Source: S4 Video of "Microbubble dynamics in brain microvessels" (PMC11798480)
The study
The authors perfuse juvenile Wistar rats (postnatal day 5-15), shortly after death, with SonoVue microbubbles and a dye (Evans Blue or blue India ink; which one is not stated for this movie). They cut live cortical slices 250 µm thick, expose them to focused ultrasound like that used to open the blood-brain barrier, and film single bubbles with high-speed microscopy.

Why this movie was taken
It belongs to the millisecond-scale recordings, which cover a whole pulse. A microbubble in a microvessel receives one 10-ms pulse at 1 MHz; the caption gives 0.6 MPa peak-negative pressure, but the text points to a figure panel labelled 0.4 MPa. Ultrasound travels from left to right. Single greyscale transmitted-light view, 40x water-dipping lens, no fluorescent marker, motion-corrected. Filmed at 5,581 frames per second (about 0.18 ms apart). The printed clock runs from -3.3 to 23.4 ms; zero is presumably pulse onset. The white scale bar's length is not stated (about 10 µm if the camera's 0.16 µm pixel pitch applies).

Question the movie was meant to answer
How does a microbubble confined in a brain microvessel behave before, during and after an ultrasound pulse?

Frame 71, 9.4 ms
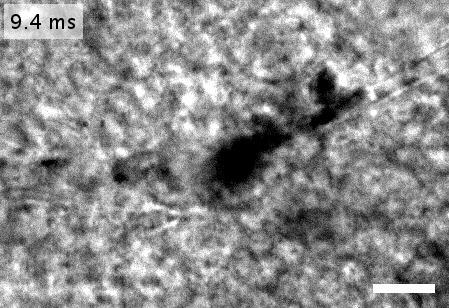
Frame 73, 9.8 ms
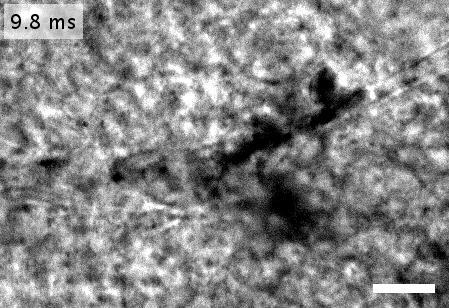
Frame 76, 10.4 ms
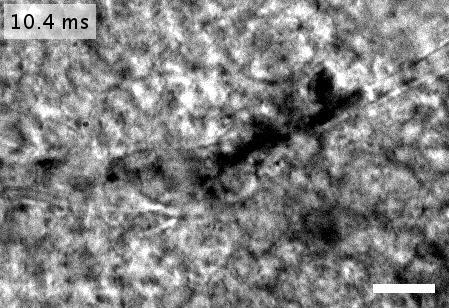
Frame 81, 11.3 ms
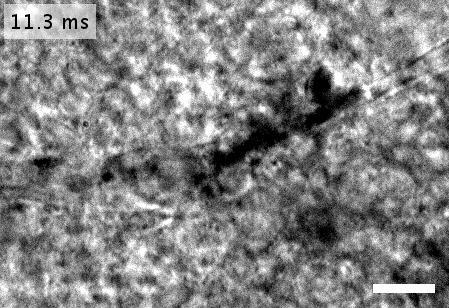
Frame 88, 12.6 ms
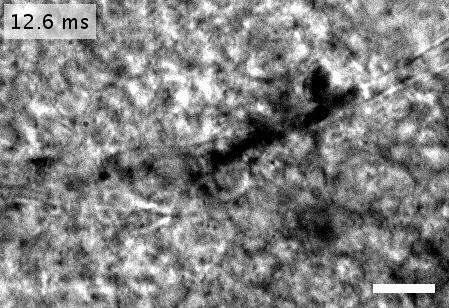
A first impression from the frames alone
Existing shadow is rearranged as the gas arrives, suggesting a hidden connected vessel as well as possible escape. Seen: a broad shadow is present before the pulse. At 9.8 ms a darker blurred patch reaches its near side, and by 10.4 ms the near side is paler and the darkest part lies further from the column, staying so to 23.3 ms. Inference: gas may have passed through an out-of-focus branch and pushed dye along it, or escaped gas may have displaced tissue overlying a deeper vessel. A purely new dye deposit does not readily explain the paling. Both routes matter because the same two-dimensional track would be scored differently as extravasation or intraluminal transit.

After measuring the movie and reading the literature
Bubble shifts an existing shadow sideways
In one event in one movie, when an ultrasound-driven bubble shot out of focus in a rat brain slice, a dark shadow already in the tissue cleared on the side it came from and darkened further along, as if dye in a hidden vessel had been pushed; whether the bubble stayed inside vessels to get there was not testable.

The deciding tests cannot be run: no z-stack, second focal plane or colour image of this slice is in the files. What follows rests on one event in one movie.

The bubble ran along a dyed microvessel for about 9 ms, became a dark blur at the end of the dye column (frames 71-72), then a fainter blur over a shadow in the tissue (frame 73), and was no longer seen as a bubble.

The first reader's observation holds. The shadow existed before the pulse. After alignment, its near side rises from -44 to about +2 grey levels relative to surroundings and its far side falls from -20 to about -56, in a step across frames 72-74 that lasts to frame 147. Peaks are about 20 times the spread in quiet tissue. The loss is about equal to the gain, 0.80 to 1.33 depending on window and threshold; I can claim no net change in darkness.

What moved? Well-matched tissue beside the path shifted at most about 3 px, while the bright and dark peaks lie 66 px apart. Pushing tissue over a fixed vessel is therefore a poor explanation, and new dye alone fails because the near side pales. Dye pushed along a hidden vessel fits best. The same bubble cleared dye by a similar amount in part of its first vessel, though not along all of it. In S6, the one known escape opened, a bubble crossing shaded tissue redistributed about a quarter as much shade; but some did change, and that shade was shallower, so the contrast is weak. The far patch fades by 14% while the cleared side does not, so it may contain gas.

The route stays open. Between column and shadow, texture correlation fell to 0.42 and 0.49 at two of three points, where a shading change predicts at least 0.95. The focal layer was disturbed, but S6's tissue track and S4's own vessel were scrambled too. An undyed branch and a puncture both fit.

Fig 3 Middle already draws the track through the shadow and files it under movement within the microvessel, without remarking on the shadow. The longest step I read there, about 49 mm/s, enters the shadow; the quoted 'around 50 mm/s' for confined bubbles may rest on it, but I did not measure every track.

Bubble escape and events left unclear by lost focus are known. New is a measured shift of an existing shadow, favouring displaced dye without proving a connected vessel.

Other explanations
1) Escaped gas only displaced tissue over a fixed deeper vessel (about 12%). Against: in matched windows with high correlation outside the corridor, lasting displacement was at most about 3 px (0.5 um), while bright and dark peaks are 66 px apart. For: texture inside the corridor really was rearranged and displacement cannot be read there.
2) The final dark patch is mainly stalled, defocused gas (about 20%). For: it stops as the 10-ms pulse ends; the authors' Fig 3 track ends at its far edge, roughly (334,234) by eye; it alone fades afterwards. Against: it does not explain the near-side clearing; no bright centre or ring is visible, unlike S6's in-focus bubble.
3) New dye deposit alone (about 5%). Against: the near side pales, which meets the first reader's own test; net added darkness is not robust.
4) Drift, focus or splice artefact (about 3%). Against: a local step after registration; controls keep texture at 0.96-0.99; frame 148 excluded.

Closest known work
Nearest: PMC11798480 (source; opened): same bubble and same track, read as confined; other bubbles shown escaping, one with dye leakage (Fig 5A), one deep into tissue (Fig 5B). Left as new: the measured clearing and darkening of the existing shadow. PMC10945333 (opened, selected passages): in vivo CAM microscopy, bubbles leaving vessels in 34% of vessels at 1 MPa to 79% at 3 MPa; some events 'unclear' through loss of optical focus. Same ambiguity, different tissue and pressure; no shadow-shift measure in the passages read. PMC7605868 (opened, selected passages): bubbles pushed into gel walls by 10-ms pulses, sometimes moving along the wall; cites tunnelling in agarose and fibrin clots (those papers not opened).

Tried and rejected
Unregistered differences were dominated by drift. First null for the integrated change returned no windows; redone in three quiet regions, means +400 to +2,037, spread about 1,000-1,100. My earlier statements of an 80-88% balance and a real net gain of darkness failed the window and threshold check (0.80-1.33) and are withdrawn. My earlier statement that S6 left shading unchanged was too strong and is withdrawn. Darkening-centroid tracking mixed dye column with shadow. Corridor width does not tell vessel from tissue: S4 path 49-68 px, S4 in-vessel 48-76 px, S6 track 17-130 px. S6 tissue track also scrambled texture (median 0.72 vs 0.97-0.98 beside it), so scrambling alone does not tell them apart either. Six literature searches gave no report of this exact effect; the index covers open papers only.

